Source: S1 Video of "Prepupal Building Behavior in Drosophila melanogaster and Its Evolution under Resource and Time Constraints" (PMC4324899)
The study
The authors let third-instar Drosophila larvae leave a central food patch and wander over a plate of non-nutritious agar, where they can dig tunnels and choose a pupation site. They describe this behavior and compare populations kept for many generations on poor or standard larval food.

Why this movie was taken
It is part of the basic description of the behavior. It shows one prepupal larva at the exit of the tunnel it dug in the agar (standard plates are 2% agar). The strain is not stated for this movie. It is a single close-up view in ordinary light, with no fluorescent marker; the paper's recordings were made with a Canon 7D camera on a Leica stereo microscope, and assays were run at 25°C. The file opens with a text title card. Many of its frames are repeats. The frame interval, total real duration and scale are not given, so playback speed is unknown.

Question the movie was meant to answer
What does a larva do at its tunnel exit before pupation, with which part of its body, and does the surrounding agar change?

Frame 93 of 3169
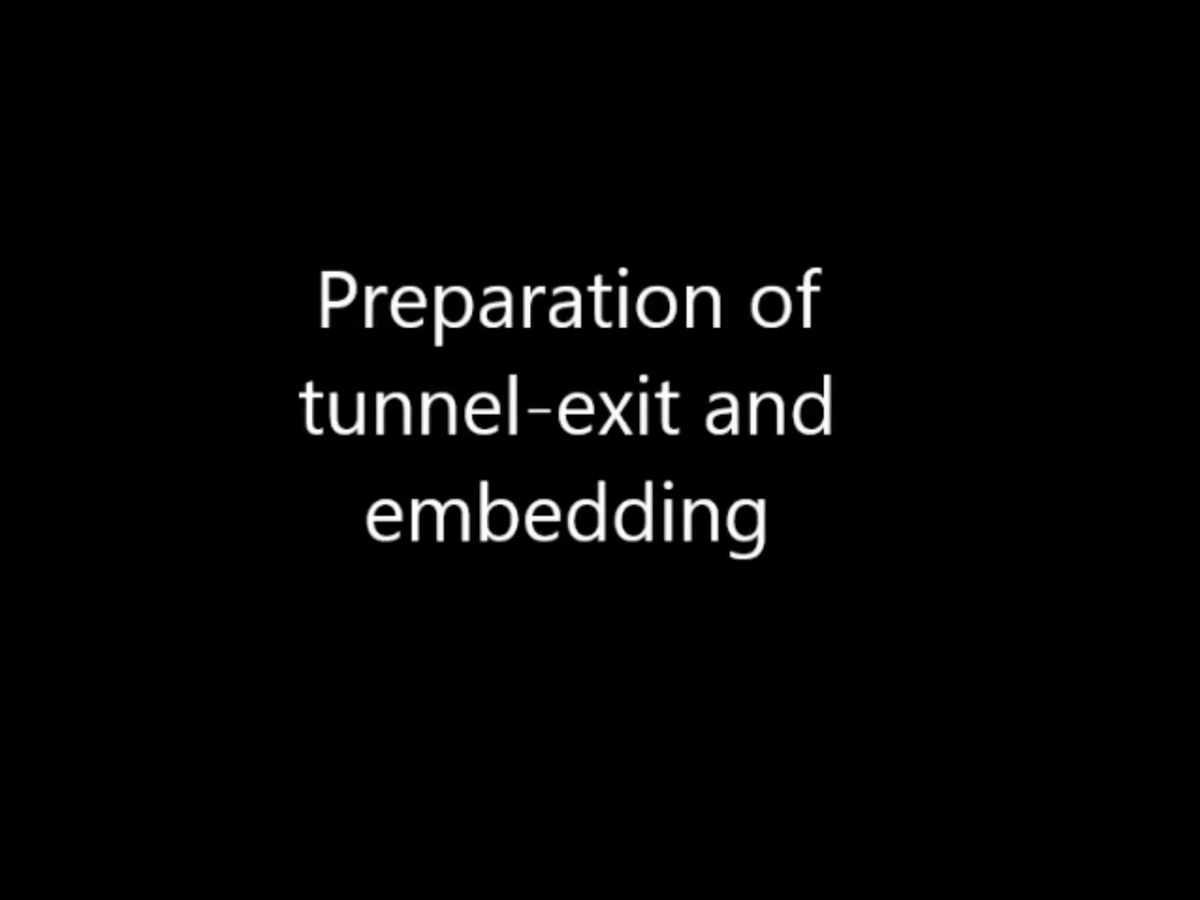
The animal to be filmed is a late third-instar Drosophila larva that has stopped feeding, left its food and dug a tunnel into agar. Its digging tools are at the head end: paired sclerotized mouth hooks, driven by muscles of the cephalopharyngeal skeleton, which scrape and pull at the substrate while waves of body-wall contraction push the body forward and denticle belts grip behind. The posterior end carries the main spiracles, so a buried larva must keep some contact with air. In other work, rising ecdysone ends wandering; whole-body contractions then shorten the larva, its front segments retract as the anterior spiracles come out, it expels and spreads salivary glue, and the cuticle finally hardens into a puparium (PMC8184853). The adult must later emerge head first, so an opening prepared beforehand would probably ease its escape, and embedding would probably protect the immobile pupa from drying or predators.

The movie asks whether the larva works the agar at its exit, with which body part, and whether the agar changes. So far no larva or agar is visible: the frame holds only the authors' title, "Preparation of tunnel-exit and embedding". That names their interpretation, so the animal's posture, activity and stage remain unknown until it appears.

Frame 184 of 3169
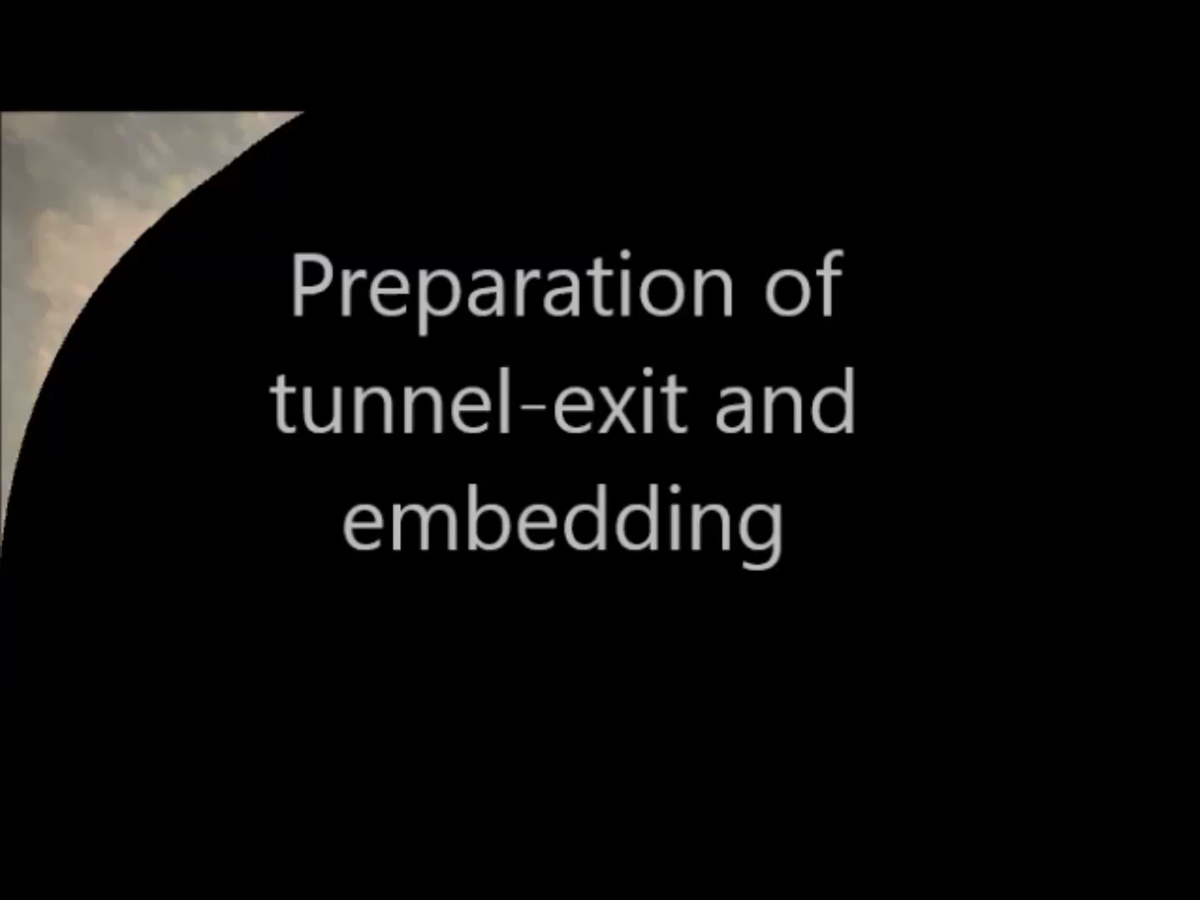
The larva's behavior still cannot be read. The title stays up for nearly the whole interval, and only at its end does a first corner of the recorded scene appear, as the title fades. That corner holds a mottled, uneven surface which is probably the agar of the plate, perhaps already roughened by digging, but no body segments, mouth hooks, tracheae or spiracles can be recognised in it. The curved boundary is the edge of a video transition, so it should not be taken for a tunnel wall or the outline of the animal.

Nothing here supports or weakens the idea that the larva works its exit with the head end. The first full view will set the baseline: which end faces the opening, whether the body is still moving, and how intact the agar around it is. Later changes in the agar can only be judged against that.

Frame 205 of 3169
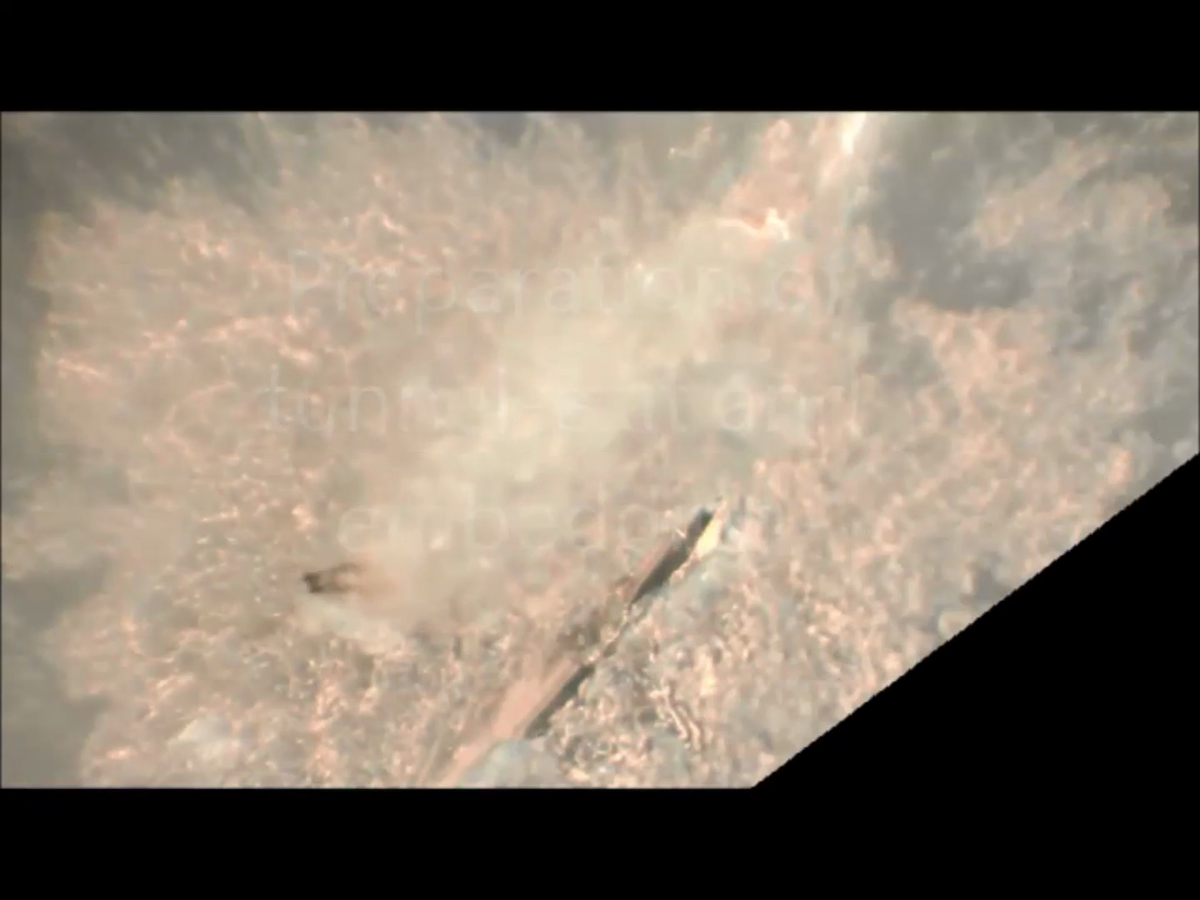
The larva is now in view and already active at its head end. A pale, opaque body lies along the roughened agar, probably whitened by the fat body that fills a late third-instar larva. A small dark, forked structure marks one end, most likely the mouth hooks and the cephalopharyngeal skeleton behind them. As the view opens, this structure shifts outward, away from the trunk, and becomes darker and sharper, while the agar beside it stays in place. That fits protraction of the mouthparts by their muscles, or an extension of the head, and gives first support to head-end work; the rhythm and any pulling stroke remain to be seen. Posterior spiracles are a less likely reading.

The agar around the body is granular and uneven, probably from earlier digging. A straight, dark-edged slit beside the larva could be part of the tunnel opening or a crack in the gel. It does not visibly change here, so it serves as a baseline.

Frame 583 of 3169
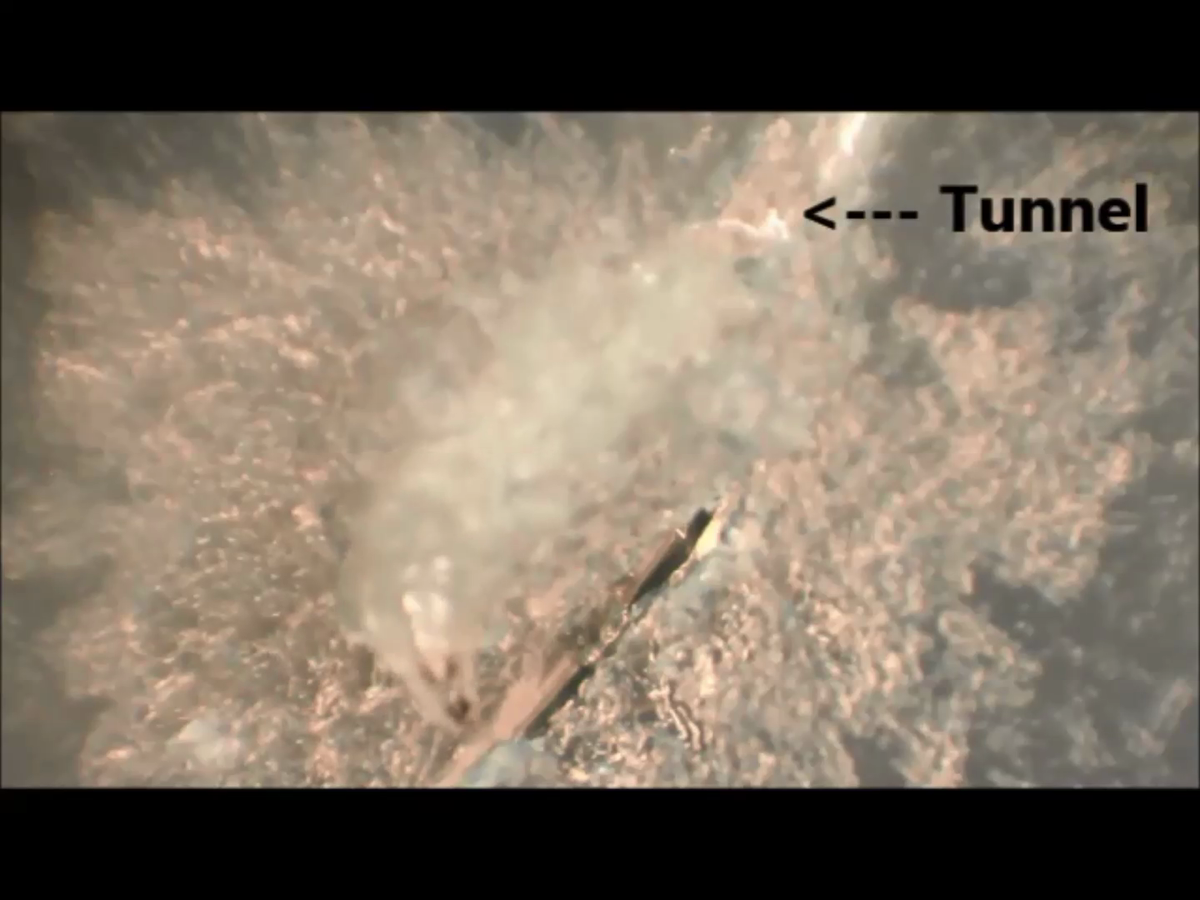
The larva keeps its rear toward the tunnel and works outside it with the head, reaching out, withdrawing and reaching again in a new direction. The mouthparts first point away from the slit, then swing toward it. The front segments next pull back into a shorter, rounder trunk and the hooks make small strokes there. The head then makes a very long reach away from the tunnel, tapering as it narrows, and finally turns the dark mouth hooks to lie beside the slit. This strengthens the head-end reading. Longitudinal muscles probably retract the front segments, while trunk contraction pushes hemolymph forward to extend them, with the rear serving as anchor. Pale paired lines behind the hooks are probably air-filled tracheal trunks.

Sweeping over an arc would let the hooks scrape and loosen agar around the exit, but no lasting change is clear yet, and the more distant agar stays put. The authors' label places the tunnel at the rear, so the unchanging slit is probably a crack or foreign object rather than its opening. The movie is marked 4x, so real strokes are slower than they appear.

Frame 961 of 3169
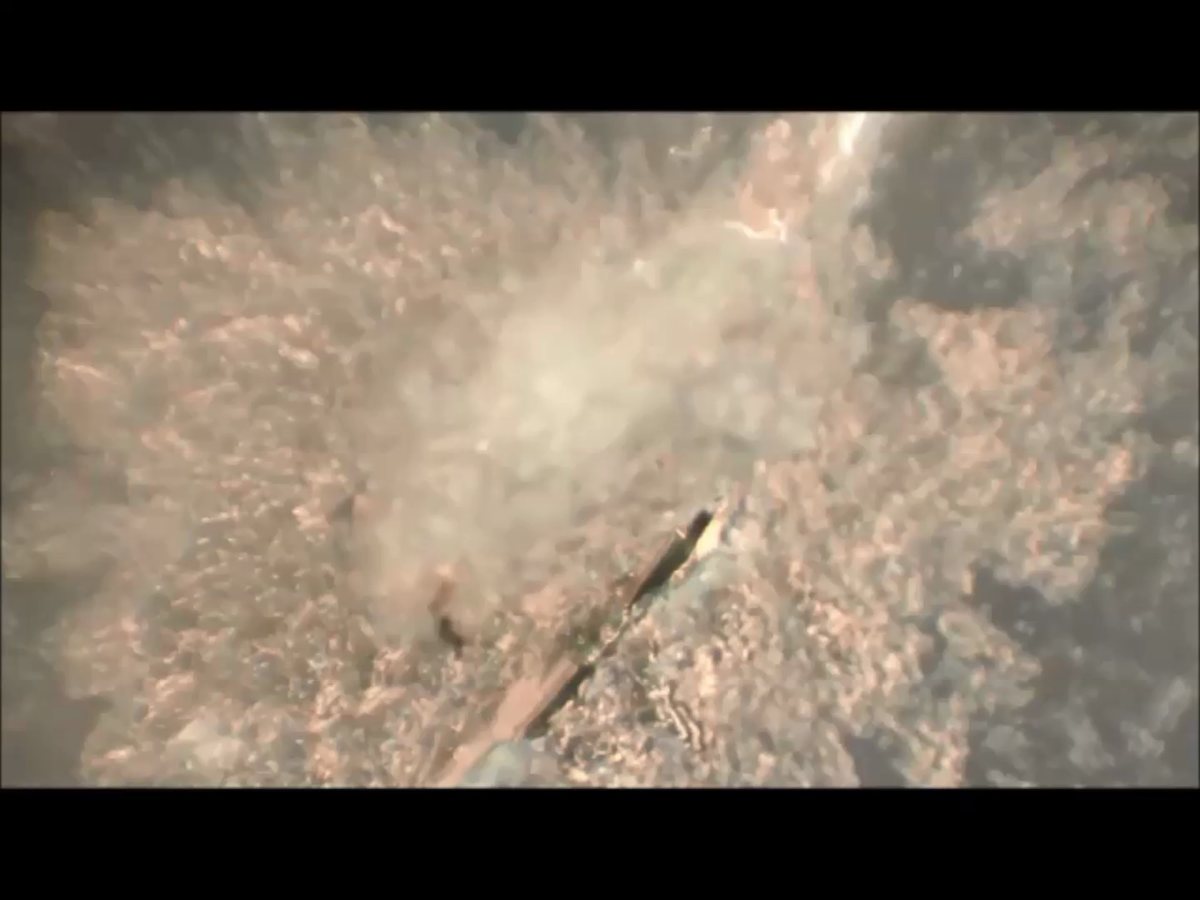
The larva repeats its work stroke while turning its head through a wide arc, so it reaches new agar from one anchored position. The mouth hooks withdraw from beside the slit and swing to the opposite flank. There they reach outward at least four times, drawn back toward the trunk between reaches, before returning toward the slit side. The rear trunk stays by the tunnel, so unequal contraction of longitudinal muscles on the two sides probably bends the front segments, while separate muscles move the mouthparts. When retracted, the dark structure shows a looped outline, as expected of the paired plates of the cephalopharyngeal skeleton, which supports the head-end identification.

A small dark spot darkens on the far flank once the hooks have moved away. A fainter dark patch lay at the same place during an earlier retraction, beside the same bright clump of agar, so it is more likely a gap or shadow bared at the trunk's margin than a freshly scraped pit. The wider agar is unchanged, and no shortening or stilling suggests that pupariation has begun.

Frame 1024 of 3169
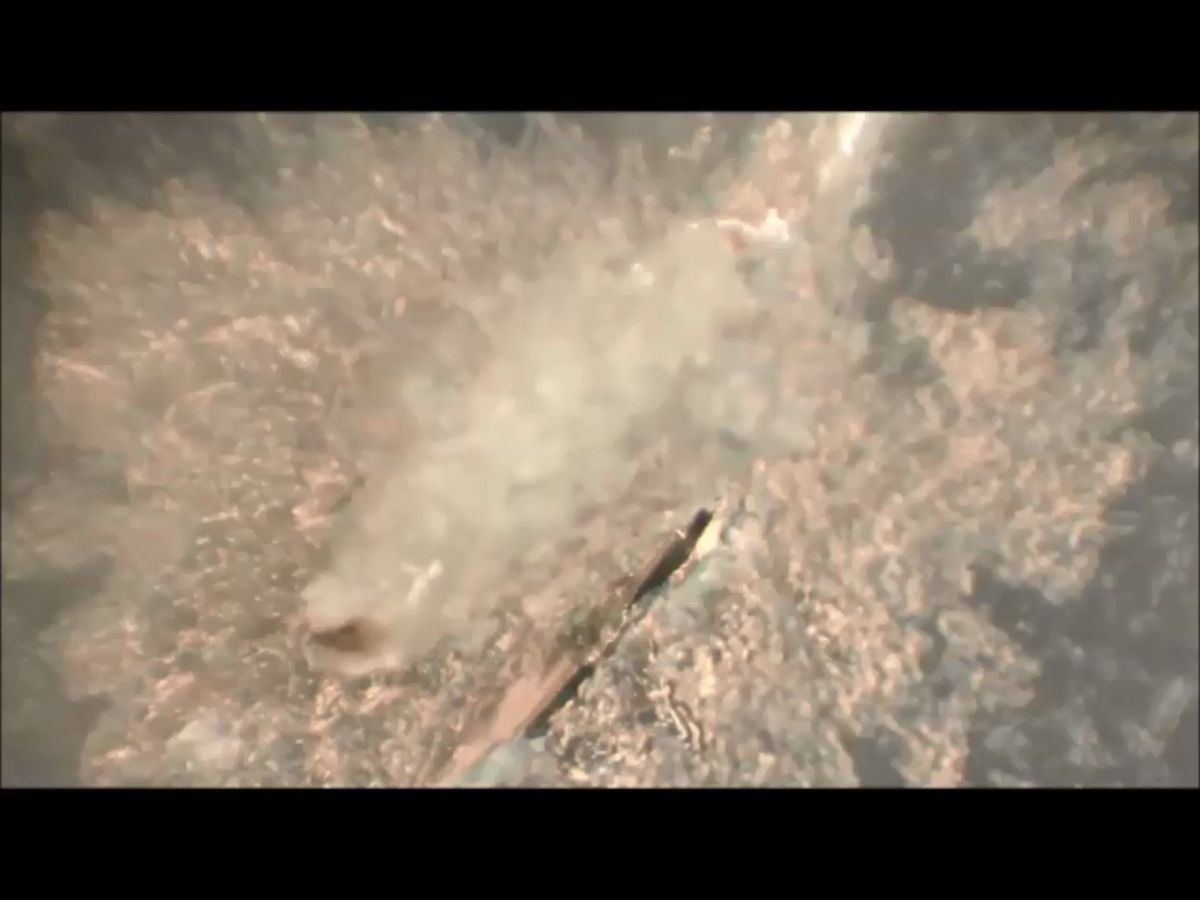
The larva makes a long, straight reach, changing from a short, broad trunk to a long, narrow one, although its hooks stop about a tenth short of the earlier farthest reach. The mouthparts first swing toward the slit and draw back into the head, showing the looped outline again. The head then advances away from the tunnel, and the hooks turn outward to the opposite flank at full stretch. Narrowing with lengthening fits a hydrostatic skeleton: body-wall muscles squeeze a nearly constant volume of hemolymph, pushing the front forward while the rear stays near the tunnel. Some forward slip of the rear cannot be excluded.

A pale, branched structure shows behind the mouthparts as the head extends. It is probably air-filled trachea or an anterior spiracle, but whether the spiracles have everted cannot be told.

The trunk has moved off agar on the far flank, yet no clear pit is exposed there, and the earlier dark spot has become indistinct, as expected if it was a shadow at the body's margin. The longer reach extends the working area again; lasting agar removal remains unproven.

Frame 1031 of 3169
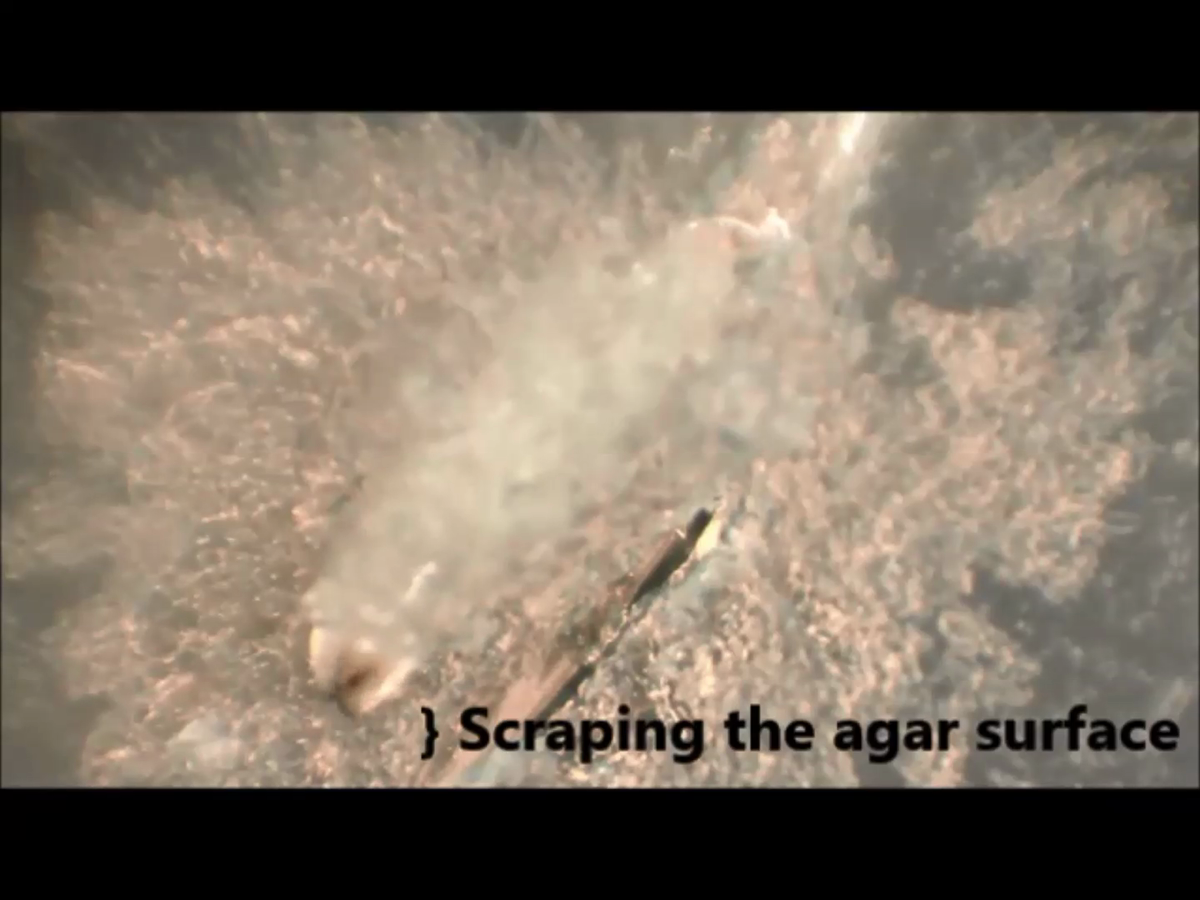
The larva now moves its head almost alone. The mouth hooks swing from the outer flank toward the body's long axis, then push a little farther from the tunnel, while the trunk holds its outline. The pale branched structure behind the head stays in place, so the motion comes from the segments in front of it, probably through neck bending and mouthpart protraction on a trunk that is already extended. Most of the swing comes first, and the smaller outward push follows.

Pale, bright-edged lobes now flank the dark hooks. They are probably the soft, unpigmented cuticle of the pseudocephalon, unfolded as the hooks protrude, though a change in head angle could also reveal them.

The authors now label this behavior "Scraping the agar surface". The larva's position and moving hooks fit that, since a steady trunk would brace each stroke. However, no loosened agar or fresh groove is visible, and the slit and nearby gel are unchanged, so the label does not itself show removal.

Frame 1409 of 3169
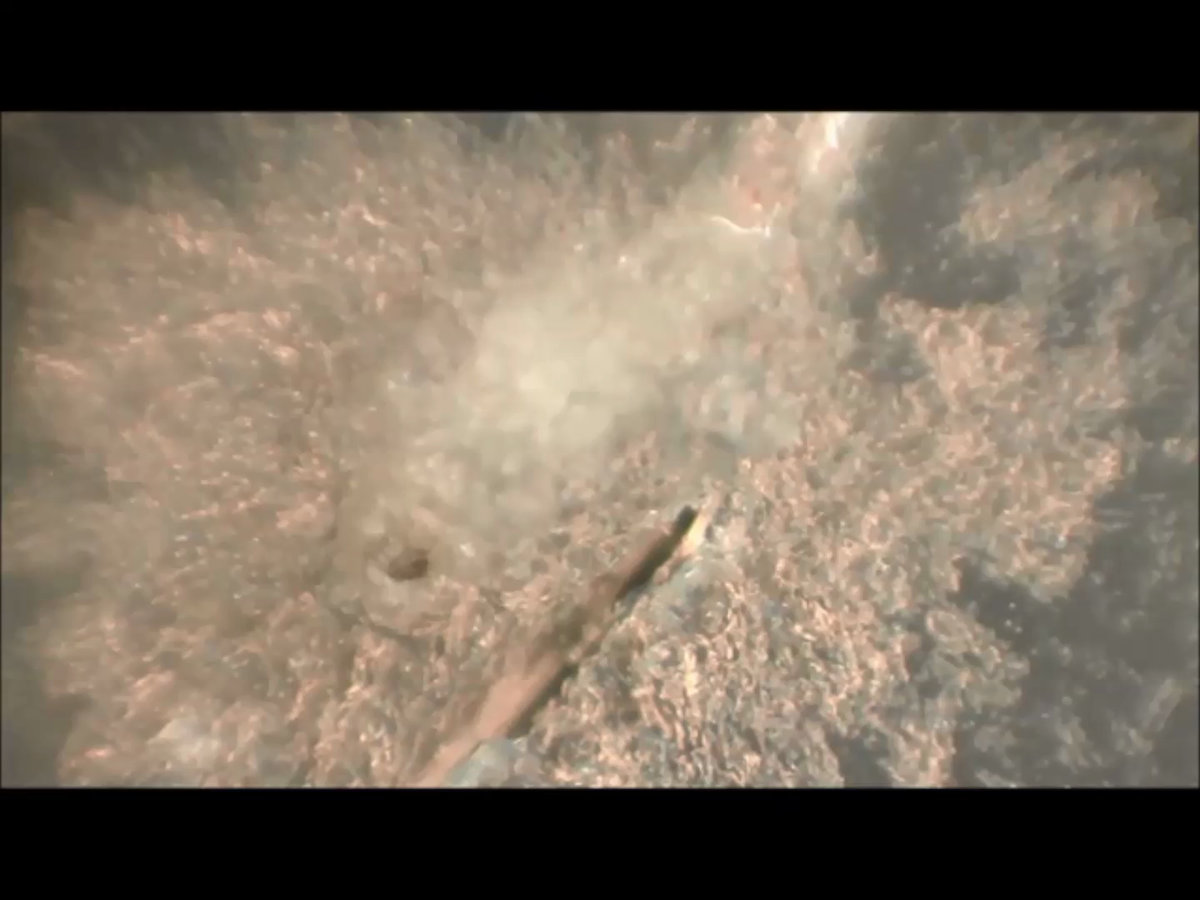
The larva completes a full reach-and-retract stroke, the clearest pulling phase so far. Its head first extends about as far as its longest earlier reach, the hooks pushing away from the tunnel as the front segments narrow. Two pale parallel lines, joined by a crosslink, then show behind the mouthparts, which supports air-filled tracheal trunks. The front half next shortens and broadens while the rear stays by the tunnel, probably through longitudinal muscle contraction. From this short posture the hooks fade and reappear several times, each time reaching toward the far flank and swinging partly back.

If the hooks grip during retraction, this stroke would drag surface agar toward the exit. A thin, curved dark line edges the agar just ahead of the retracted head and persists while the hooks move; it could be a scraped groove, but it follows the head's outline and similar lines appeared at earlier retractions, so it is more likely the body's own margin. The slit's middle looks less covered by granular material only because the focus is gradually changed here, blurring grains that stayed in place through the strokes. Agar may be disturbed, but neither its removal nor its transport is shown.

